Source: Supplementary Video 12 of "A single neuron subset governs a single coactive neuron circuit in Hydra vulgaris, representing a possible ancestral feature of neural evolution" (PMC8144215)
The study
The authors make transgenic Hydra vulgaris (strain AEP) expressing the calcium sensor GCaMP6s in neurons defined by paralogs of the neuropeptide gene Hym-176, and film neuron activity and body movement to test what each neuron subset does.

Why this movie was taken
It shows a double transgenic polyp, Hym-176B::GCaMP x Hym-176C::GCaMP, soaked in 1% procaine, a voltage-gated sodium channel blocker. Hym-176B marks neurons of the body column and Hym-176C marks neurons of the peduncle (foot). Both carry the same sensor (shown in grey, brighter when calcium rises), so the two groups are told apart by position, not colour. Single panel; the living animal is held between two glass slides with a 0.1 mm spacer under a fluorescence dissecting microscope. Recorded at 30 ms per frame, played at real-time speed; many frames of the file are repeats. No clock or scale bar is visible, and head and foot are not labelled.

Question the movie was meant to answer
Under procaine, when are the body and foot neurons active relative to each other, and does the animal move?

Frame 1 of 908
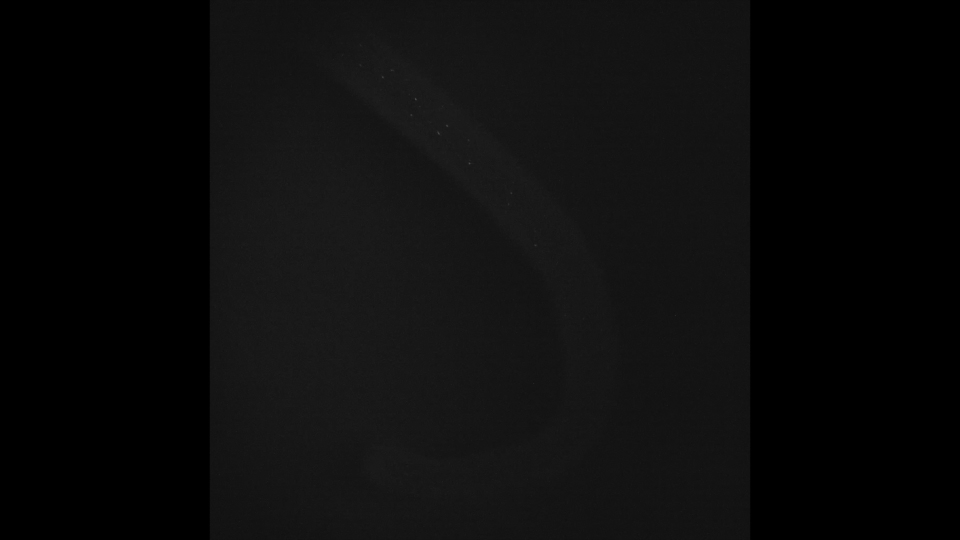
The animal is a Hydra polyp, a two-layered tube whose epithelial cells are also its muscle: ectodermal fibres run lengthwise and shorten the body, while endodermal fibres run around it. A diffuse nerve net drives these sheets. In other work, synchronous firing of one ectodermal circuit accompanies whole-body contraction, and Hym-176 peptide makes the ectodermal muscle contract, especially in the peduncle. Here GCaMP6s reports calcium in Hym-176B neurons of the body column and Hym-176C neurons of the peduncle, so position alone tells the groups apart. Procaine should weaken sodium-dependent spiking, testing whether the two groups still fire, whether they remain coordinated, and whether their firing still moves the muscle.

At this moment the net is largely quiet and the polyp is relaxed, its column long, slender and bent in an open curve, much of which may reflect confinement between the slides. A sparse scatter of neuron cell bodies glows weakly along one arm, with no network-wide flash; these are probably cells at resting calcium or weakly active, which one frame cannot separate. The rest of the column and the opposite end show no distinct neurons. Without visible tentacles I cannot yet say which end is the foot, so I leave these dim cells unassigned.

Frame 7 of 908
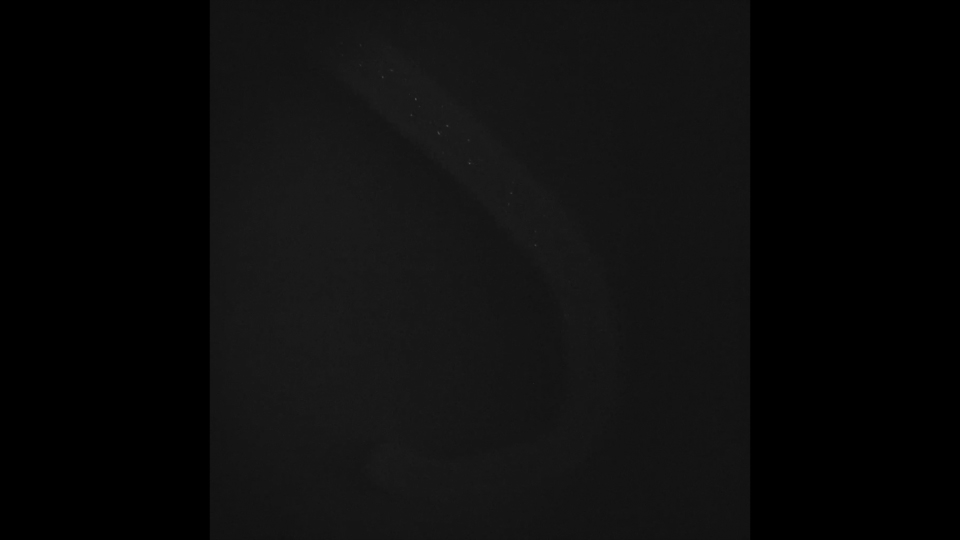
The net stays quiet and the muscle sheets stay slack over this fraction of a second. The same neurons glow at the same spacing along the one arm, and the column keeps its length and bend, so no contraction has begun. A few neighbouring cell bodies among them are slightly easier to pick out than before, but the difference is about as small as frame-to-frame noise and does not spread to the rest of the column, so I would not call it firing.

A steady, dim glow fits GCaMP6s reporting resting calcium better than a synchronous burst, which should light many cells together. The quiet does not yet show that procaine has silenced these neurons: in other work, Hydra's contraction circuits also rest for many seconds between bursts, far longer than this interval.

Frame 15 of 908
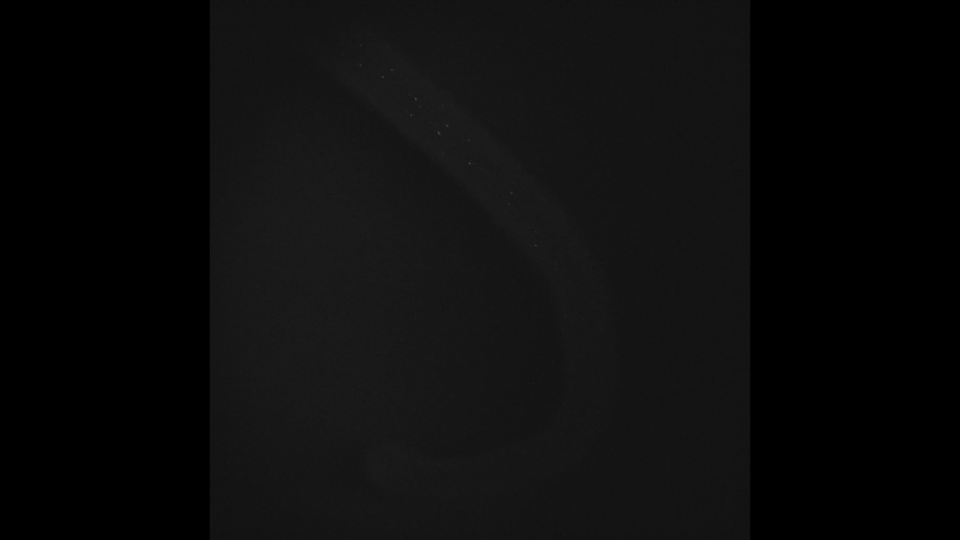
Neither the neurons nor the muscle visibly changed over this further quarter second. The same scattered cells hold their weak glow along the one arm, no neurons join them around the bend or in the opposite arm, and the column keeps its length and curve. A few cells look marginally fainter than before, but no more than they flicker between neighbouring frames, so I do not read this as calcium falling after a spike.

The interval is still informative about fast events. GCaMP6s typically brightens within a few hundred milliseconds of firing and fades more slowly, so a strong synchronous burst beginning early in this stretch should have started to show. Its absence supports resting calcium in these cells, though weak or isolated spikes could go undetected. With no burst in either arm, the movie cannot yet separate a normal pause from suppression by procaine, or say how body and peduncle neurons are timed.

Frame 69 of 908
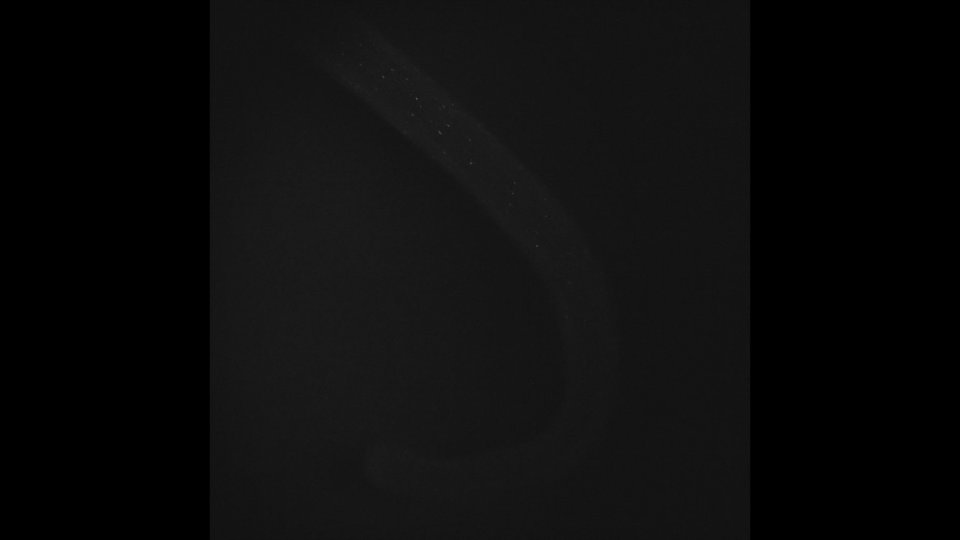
The net stays at rest for most of this stretch, then more neurons in the arm already glowing begin to brighten together, probably the start of a synchronous calcium rise. Until the last few tenths of a second the same cells hold their weak glow. Then faint cell bodies appear between them and on toward the bend, while the diffuse glow of that arm lifts slightly. The change is modest, but it involves many cells at once, unlike the single-cell flicker seen before. A small shift in focus could also reveal dim cells, so it needs to grow or decay like a GCaMP6s transient to be convincing.

If it is firing, procaine has not fully silenced this group, perhaps because the block is incomplete or calcium channels carry part of the spike. The opposite arm shows no matching rise. The column has moved only marginally and has not shortened, so no contraction accompanies this onset yet. I still cannot say which end is the foot.

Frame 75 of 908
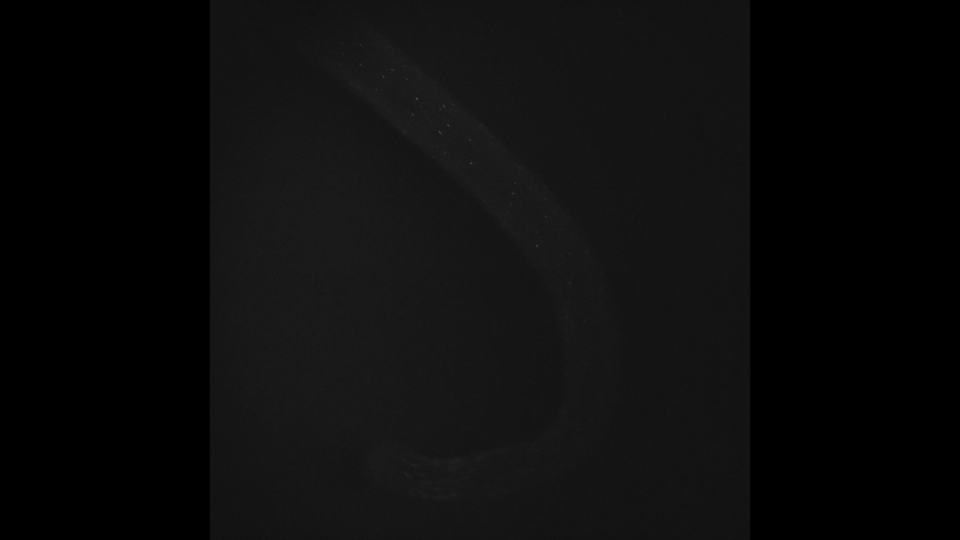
The calcium rise that began in the other arm now travels along the column, and the neurons at the opposite end join it. Scattered cells round the bend brighten first, then cells beyond it. A dense group of cells and short processes just behind the rounded tip goes from invisible to clearly bright within about 0.2 s. So many cells rising in spatial order on GCaMP6s timescales is hard to explain by focus, and supports the earlier rise as real firing. The packed neurons stopping short of a bare, rounded tip suggest the peduncle above the basal disc, because in other work the Hym-176C regulatory region marks peduncle neurons of the contraction-burst circuit (PMC11452936). I therefore assign these to Hym-176C and the sparser cells to Hym-176B.

The body neurons keep their raised glow, so body activity leads peduncle activity by about 0.4 s, probably as excitation conducted down the column. The order fits a wave, though a shared drive with a delay is not excluded. Synchronous firing apparently survives procaine, by incomplete block or non-sodium currents. The column has not shortened so far.

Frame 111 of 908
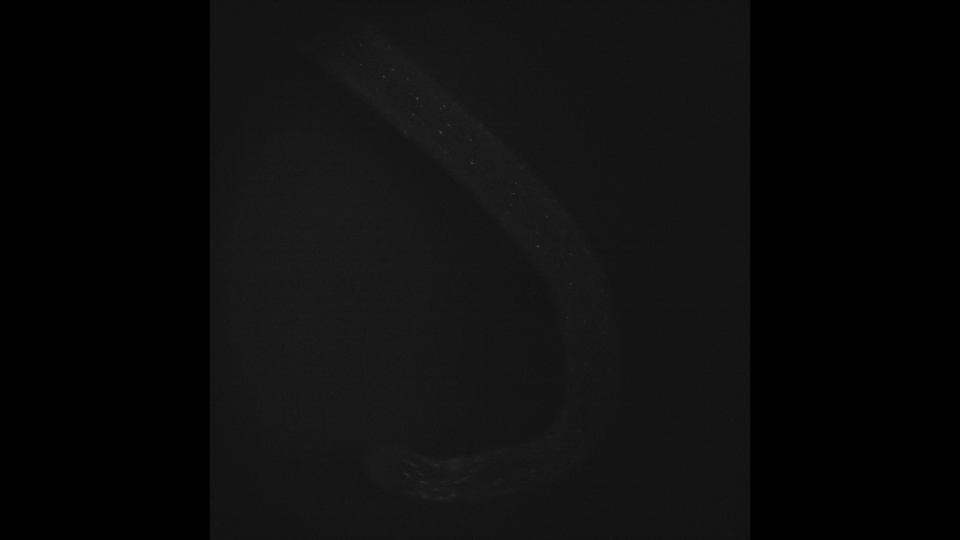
The peduncle neurons complete a single shared calcium rise and only begin to recover. Their cell bodies and processes are still on the way up at the start and reach their brightest about 0.5 s later. They then lose roughly a tenth of the rise by the end of this roughly one-second stretch. The fast rise and slow fall fit a GCaMP6s transient, with sensor unbinding and calcium clearance shaping the tail, and no second rise marks another volley. The body neurons hold a plateau for most of the interval and fade only slightly, so each group answers this event with one step up rather than a brief spike.

The column keeps its length and bend through the peduncle peak, when shortening would be expected if this firing drove the ectodermal muscle effectively. So neuronal firing and movement appear uncoupled here. Procaine may block transmitter release or the muscle's own excitation; alternatively, one volley may be too weak to contract the body, since in other work each contraction burst is a rapid series of contractions (PMC3882753).

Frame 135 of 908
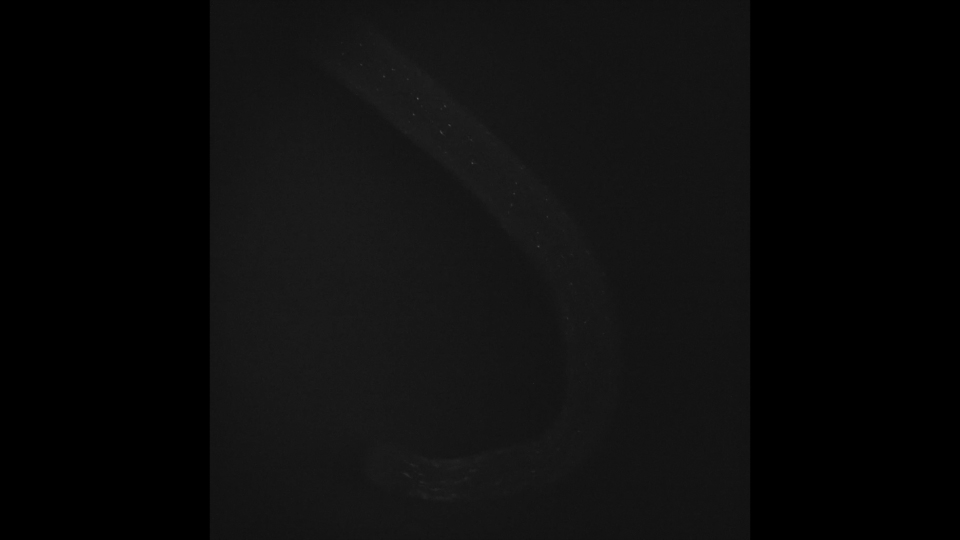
Both neuron groups recover from their shared firing, and neither fires again. The Hym-176C group dims steadily over about 0.7 s with no rebound, but still keeps about three quarters of its rise, so its calcium is cleared much more slowly than it entered. The Hym-176B cells sink slightly along the body arm, while cells round the bend barely change. Their more gradual decline means that body neurons, too, remain well above their starting glow. This could reflect slower calcium clearance in them, continued low-level firing, or simply slow GCaMP6s release.

The column has not shortened, so the completed peduncle volley produced no visible contraction, even with a delay.

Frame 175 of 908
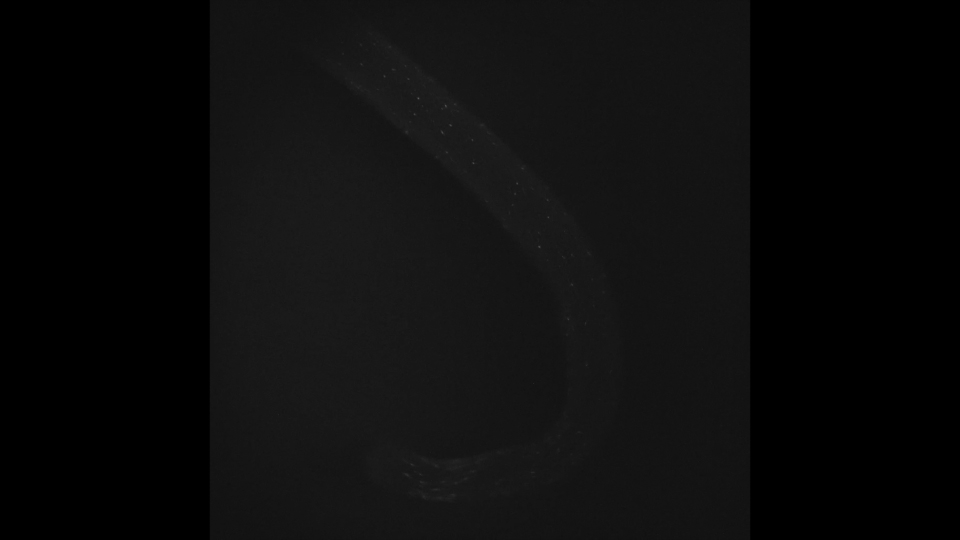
Both neuron groups fire a second volley, body first and peduncle after it. For about the first 0.3 s both keep fading. Hym-176B cells along the arm then brighten together, including cells at its margins, and the rise passes round the bend to cells that were nearly invisible. About 0.45 s after the arm, the whole dense Hym-176C group above the foot brightens as well, and within about 0.4 s it regains almost the full brightness of its first peak. The order and lag repeat those of the first volley, which strengthens the case for excitation conducted down the column to the foot. It begins about 2.6 s after the first.

The peduncle's gain is smaller than in its first volley only because its calcium had not cleared; its peak is nearly the same. The body cells climb above their first plateau, so their calcium signal adds up from one volley to the next.

The column does not shorten, so a second volley in both groups still moves no muscle, which strengthens the case for uncoupling under procaine.

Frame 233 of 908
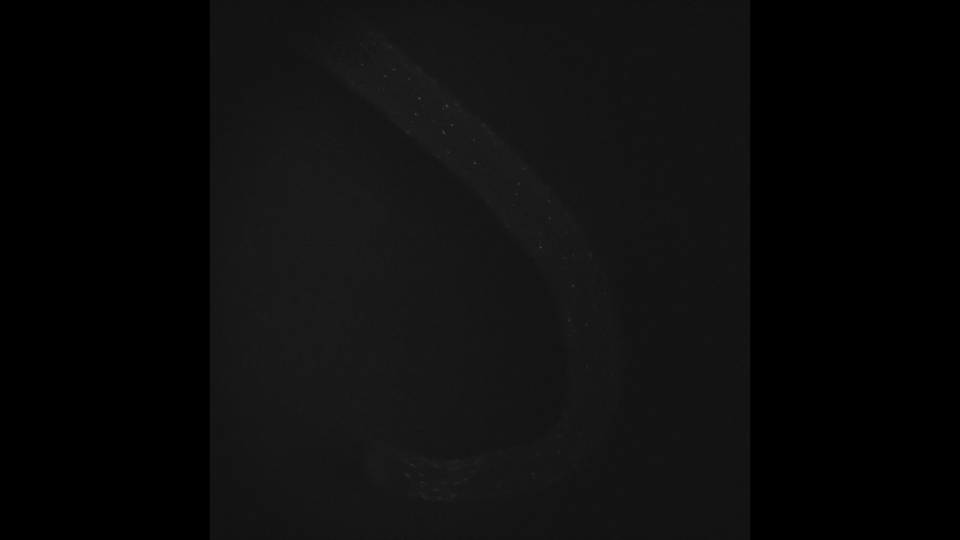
Both neuron groups pass the peak of the second volley and recover together. The Hym-176C cells above the foot reach their maximum in the first few tenths of a second, matching their first peak, then dim steadily and lose about a quarter of their signal by the end. The Hym-176B cells fade gradually in place, and the fainter ones at the margins and round the bend lose contrast while the brightest stay visible. This slow, shared decline fits calcium clearance and GCaMP6s unbinding after one event, and no further volley starts.

Two body volleys have now been followed by two peduncle volleys of equal peak, so the body-to-foot coupling has held one-to-one in procaine. The peduncle falls faster than the body, which suggests that the two neuron types clear calcium at different rates, or that the body cells go on firing at a low level.

The column drifts slightly sideways but does not shorten, so even a delayed contraction to the second volley is not evident.

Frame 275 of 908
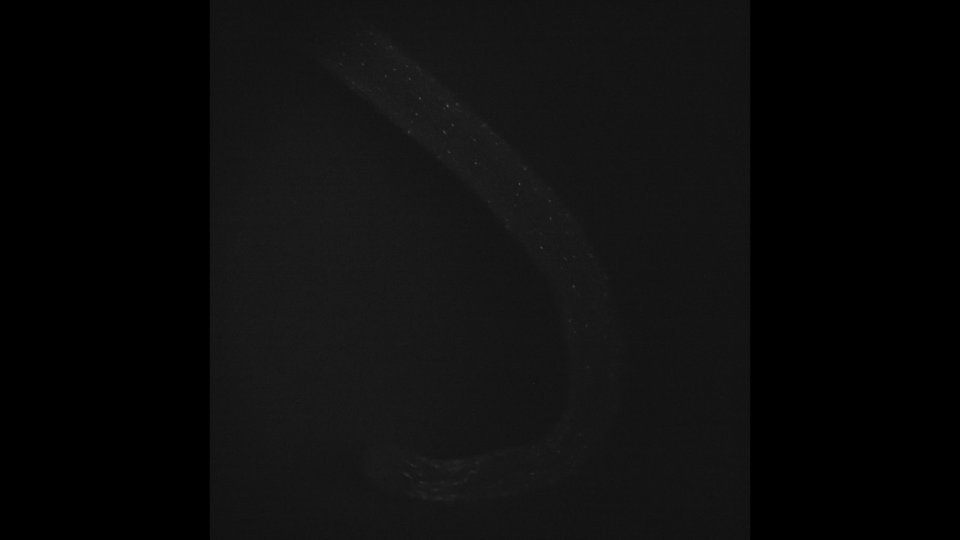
A third volley runs through both neuron groups in the same order. Hym-176B cells keep dimming for about 0.4 s, then brighten together within roughly the next half second, again including faint cells at the margins of the column and, slightly later, farther round the bend. The Hym-176C group begins to rise about 0.4 s after the body arm. By the end it has regained nearly its earlier peak brightness. The three volleys start about 2.6 and 3 s apart, a fairly even spacing that suggests a pacemaker in or upstream of the body circuit still works in procaine.

The order and lag have now repeated three times, so conduction from body to foot is the simplest reading; a shared upstream drive with a fixed delay remains possible. The body cells again end brighter than after the previous volley, whereas the peduncle returns to the same ceiling, perhaps because its sensor or its calcium signal saturates. The column still does not shorten, so repeated volleys continue without visible contraction.

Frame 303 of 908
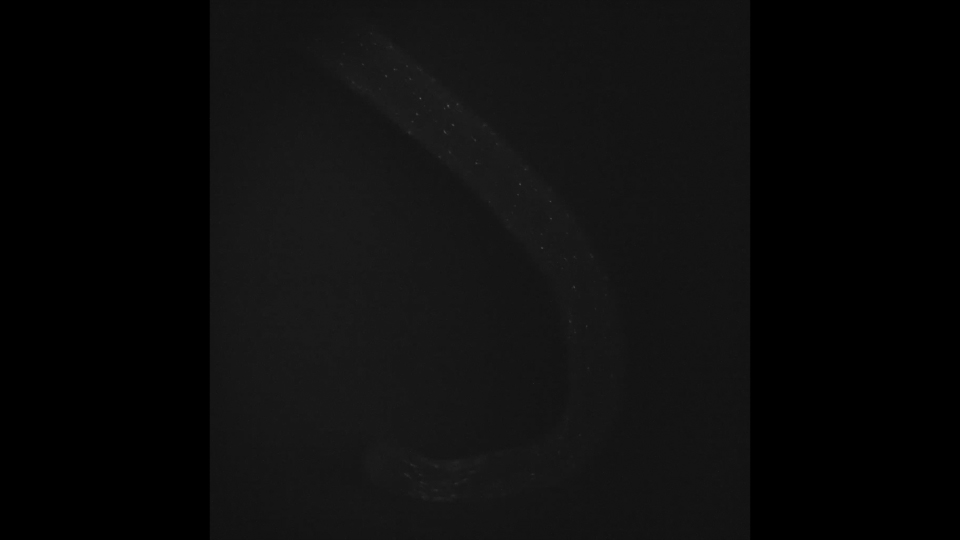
The third volley is running down without a follow-up. Over this stretch of a little under a second, the Hym-176B neurons fade slowly in place. The brightest cell bodies still stand out, but the fainter ones at the column's margins and toward the bend lose contrast, as expected while calcium is cleared and GCaMP6s releases it. No body cells brighten anew.

The Hym-176C group above the foot starts at its peak, as bright as in its first two volleys, and dims a little by the end. Its recruitment by the third volley was therefore full, not partial. The sensor's slow decay could hide small repeated spikes in either group.

The column keeps its length and bend through this recovery, so no delayed contraction follows the third volley, again consistent with firing uncoupled from effective muscle shortening.

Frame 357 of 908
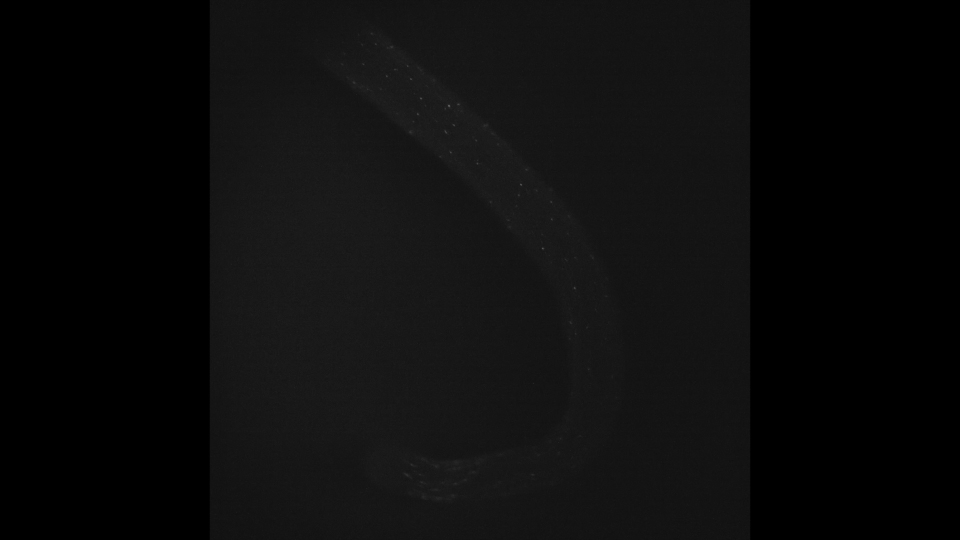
Both neuron groups fire a fourth volley, again body first. Hym-176B cells keep fading for about 0.7 s. Cells along the arm then brighten together within about 0.3 s, including those at the column's margins, with the cells round the bend a little later. The Hym-176C group, which has been dimming until then, starts to rise about 0.4 s after the arm and reaches its usual peak near the end of the interval. The onset comes about 2.5 s after the third, within the earlier spacing, which strengthens the case for a pacemaker that still works in procaine.

Every body volley so far has recruited the peduncle fully and with nearly the same lag, so conduction to the foot looks reliable rather than failing. The body cells add a slightly smaller step than before on a higher base, so their signal may be nearing a limit.

The column again keeps its length and bend, so repeated rhythmic firing still produces no visible contraction.

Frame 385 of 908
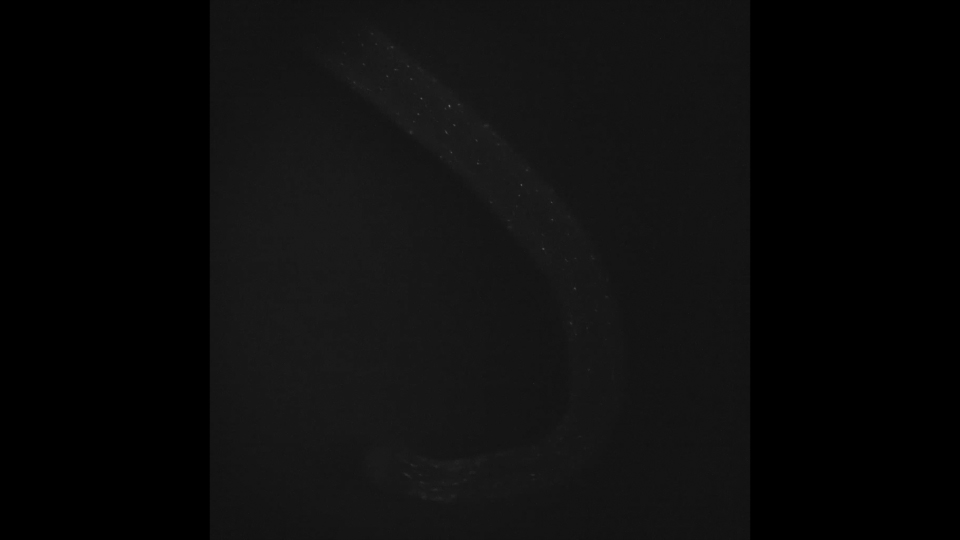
The fourth volley runs down in both neuron groups, with no new firing. Over a little more than 0.8 s, the Hym-176B neurons stay near their raised level at first, then fade slightly in place. The brightest cell bodies persist while the faint ones at the column's margins and toward the bend lose contrast.

The Hym-176C group above the foot starts at the peak of its own fourth volley and dims steadily, most clearly in the processes on the column side. It has answered this body volley as fully as the earlier ones, so the one-to-one coupling still holds, and the decline here is the same clearance seen after each of them.

The column keeps its length and bend, so no late contraction follows the fourth volley either.

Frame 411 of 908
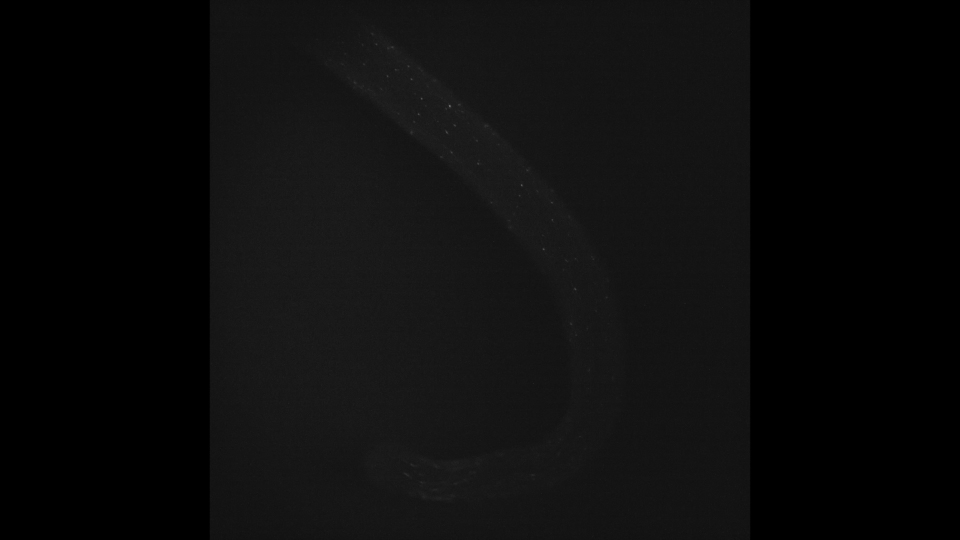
The body neurons finish recovering from the fourth volley and begin a fifth. For about the first 0.6 s the Hym-176B neurons fade slowly in place. In the last 0.1 to 0.2 s the cells along the arm start to brighten again, and the diffuse glow of the arm lifts with them. The change is small so far, but it grows steadily, involves many cells and comes about 2.4 s after the fourth onset, as the rhythm predicts, so it is probably the front of a new volley.

The Hym-176C neurons are still dimming. That fits the order seen each time so far, in which the peduncle follows the body arm by about 0.4 s, so a peduncle rise would not be expected yet. The column keeps its length and bend, and the muscle shows no delayed contraction to the fourth volley.

